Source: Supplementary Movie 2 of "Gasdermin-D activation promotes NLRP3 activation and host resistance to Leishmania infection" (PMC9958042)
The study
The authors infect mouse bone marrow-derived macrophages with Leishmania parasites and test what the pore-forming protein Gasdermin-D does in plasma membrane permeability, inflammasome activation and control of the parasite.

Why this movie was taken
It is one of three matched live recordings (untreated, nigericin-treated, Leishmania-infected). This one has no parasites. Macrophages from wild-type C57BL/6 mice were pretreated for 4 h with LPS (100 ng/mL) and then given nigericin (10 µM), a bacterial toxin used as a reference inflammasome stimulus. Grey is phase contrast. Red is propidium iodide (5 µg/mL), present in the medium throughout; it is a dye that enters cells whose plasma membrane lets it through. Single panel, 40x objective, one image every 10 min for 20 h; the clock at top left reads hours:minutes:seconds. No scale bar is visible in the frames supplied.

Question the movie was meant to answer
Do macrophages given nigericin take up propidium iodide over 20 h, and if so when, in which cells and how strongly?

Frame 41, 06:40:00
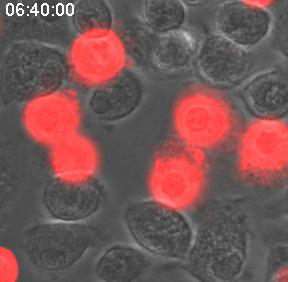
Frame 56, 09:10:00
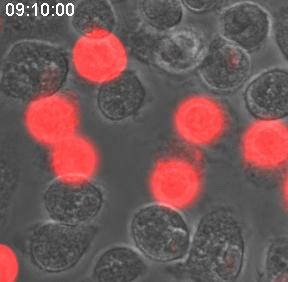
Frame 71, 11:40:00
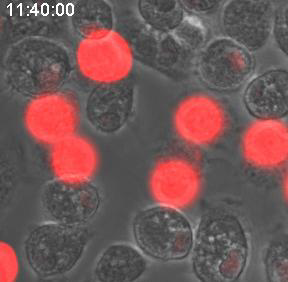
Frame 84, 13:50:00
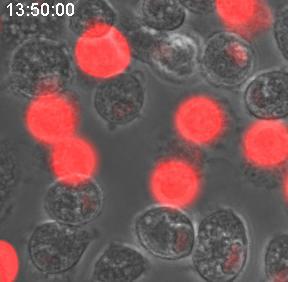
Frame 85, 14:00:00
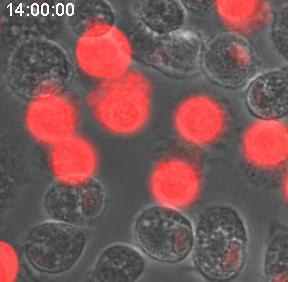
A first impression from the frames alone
Survivors hold dim, slowly growing, nucleus-shaped propidium for up to about 13 h without saturating, while still changing shape. Frames show dim patches appearing one cell at a time from 06:40 and becoming bean- or oval-shaped. They persist to 20:00 in cells with sharp outlines that still spread or retract. Propidium binds nucleic acid and is retained, so a freely open membrane should fill a cell quickly, as the corpses do within 10-20 min. Inference: permeability is intermittent or very small, possibly a few Gasdermin-D pores balanced by repair, giving a long-lived intermediate state. Endocytosed dye and engulfed DNA are not excluded, and untreated cells reportedly show a small late patch.

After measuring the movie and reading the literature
Unlysed macrophages slowly collect a dead-cell dye
In one movie of nigericin-treated macrophages, all 11 clearly outlined cells that had not burst by 20 h held a little of the dead-cell dye propidium iodide, gained slowly over as much as 13 h and often where the nucleus lies, but how the dye gets in was not tested.

The tests that would settle the mechanism were not filmed: no Gasdermin-D knockout, repair block, nuclear marker or unsaturated exposure. What follows is one field of one movie.

By 20 h, 11 of 11 well-outlined unlysed macrophages hold a dim red patch; about three edge or indistinct cells do not or cannot be read. In the five cells with clean tracks, onset ranges from 07:10 to 12:50 and the signal rises over hours to at most about 80, against about 188 for display-clipped corpses. Eight of nine corpses fill within one 10-min interval. Growth is not universal: three of five tracks still rise at the end and two level off or dip.

Where is the dye? On unblinded inspection, 4 of 10 patches lie on a clear nucleus-like body, 3 are plausible and 3 are not matched. In one cell the nucleus is visible hours before the red; in another the patch coincides with the later corpse nucleus. Some patches could still be endocytic or engulfed material.

Are these survivors? Late frame-to-frame correlation is 0.58-0.84 in seven dim cells against 0.94-0.95 in six of seven corpses, so most are not inert. But one dim cell overlaps the seventh corpse (0.83), and six of seven dim cells became more static than earlier. Two of three late-lysing cells had a multi-frame dim phase beforehand; the third had one frame; five early-lysing cells had none of their own. 'Not yet lysed' is the safe wording.

Untreated cells show only two or three late patches, from about 16 h; infected cells show mostly puncta. Display scales may differ.

The best explanation is slow net dye entry in nigericin-stressed unlysed cells. Few Gasdermin-D pores with repair remains possible but is inference, and the paper's data weaken it as sole route: about 55% of Gsdmd-deficient cells are PI-positive after nigericin in Fig 2c and Supplementary Fig 3a. Those endpoints do not isolate the dim cells.

The paper reports only stronger staining with nigericin, though Fig 2f shows uncommented dim marks in unlysed cells. The nearest opened study finds reversible, PI-permeable Gasdermin-D pores and viable cells after brief nigericin. What is left as new is a modest single-cell, hours-long description under continuous nigericin.

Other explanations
1) Gasdermin-D-independent leak, from ionophore stress or slow/apoptotic dying with secondary necrosis (about 40% as main route). For: about 55% of Gsdmd-/- cells are PI-positive after nigericin in Fig 2c and about 56% in Supplementary Fig 3a, where untreated is about 0 (read from plots); 6 of 7 dim cells quieten. Against: wild type is higher (about 80% and 88%); no fragmentation or apoptotic bodies seen in the long-lived dim cells. Those assays are endpoint and do not separate dim from bright.
2) Few Gasdermin-D pores with repair (about 22%). For: about 63% of nigericin cells have cleaved Gasdermin-D in Fig 1e; published reversible pores. Against: rival 1's knockout figures; no genotype test on this dim state.
3) Endocytosed dye or engulfed corpse DNA (about 23% overall, higher in the 3 unmatched cells). For: 3 of 10 without nuclear match, one phase-bright; neighbouring corpses; puncta in Movie 3. Against: 4 clear nuclear matches and the central-cell match; no engulfment seen.
4) Background PI entry or light damage over 20 h (about 10%). For: 2-3 untreated cells late. Against: hours later and rarer, but display scaling may differ.
5) Glare or display artefact (under 5% for the clean cells). For: three cells next to corpses were contaminated. Against: five separated patches follow their cells.

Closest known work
Nearest opened: PMC12501301 (passages): after nigericin, THP-1 cells take up PI through reversible Gasdermin-D pores and stay viable if the drug is washed out at 1 h. Same: PI-permeable yet viable. Differs: washout, flow cytometry, different cell. Left as new: an hours-long single-cell course of dim PI, under continuous nigericin in primary macrophages, with onset differing between cells.
PMC9958042 (source, opened): weak PI named as transient permeabilisation in infected cells; the nigericin dim class is visible in Fig 2f but unmentioned.
PMC8748731 (opened passages): Gasdermin-D pores open and close over tens of seconds; optogenetic calcium readout, not PI over hours.
PMC5682879 (opened passages): dye entry coincides with loss of movement in macrophages given an NLRC4 stimulus; here cells quieten but most are not frozen.
PMC6294780 (opened passages): minutes-scale steps before rupture; no long dim class in passages read.
PMC7408007 (abstract only, not opened): apoptotic caspases engaged independently of Gasdermin-D permeabilisation; supports rival 1.
No closer match in searches.

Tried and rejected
'Dim red precedes every late lysis' (my first draft): corrected to 2 of 3 after a check. 'Several times more active than corpses': replaced by correlations, with one overlap. Shared constant leak behind a threshold: disfavoured by slopes and onsets. Corpse glare as full cause: rejected for five separated cells; tracks of the left, top-left and beneath-corpse cells were contaminated and their slopes dropped. Bursts versus constant leak: not testable at 10 min and this noise. Total absence in untreated cells: rejected (2-3 cells). Saturated object in Movie 1 frames 105-107: transient, not counted.

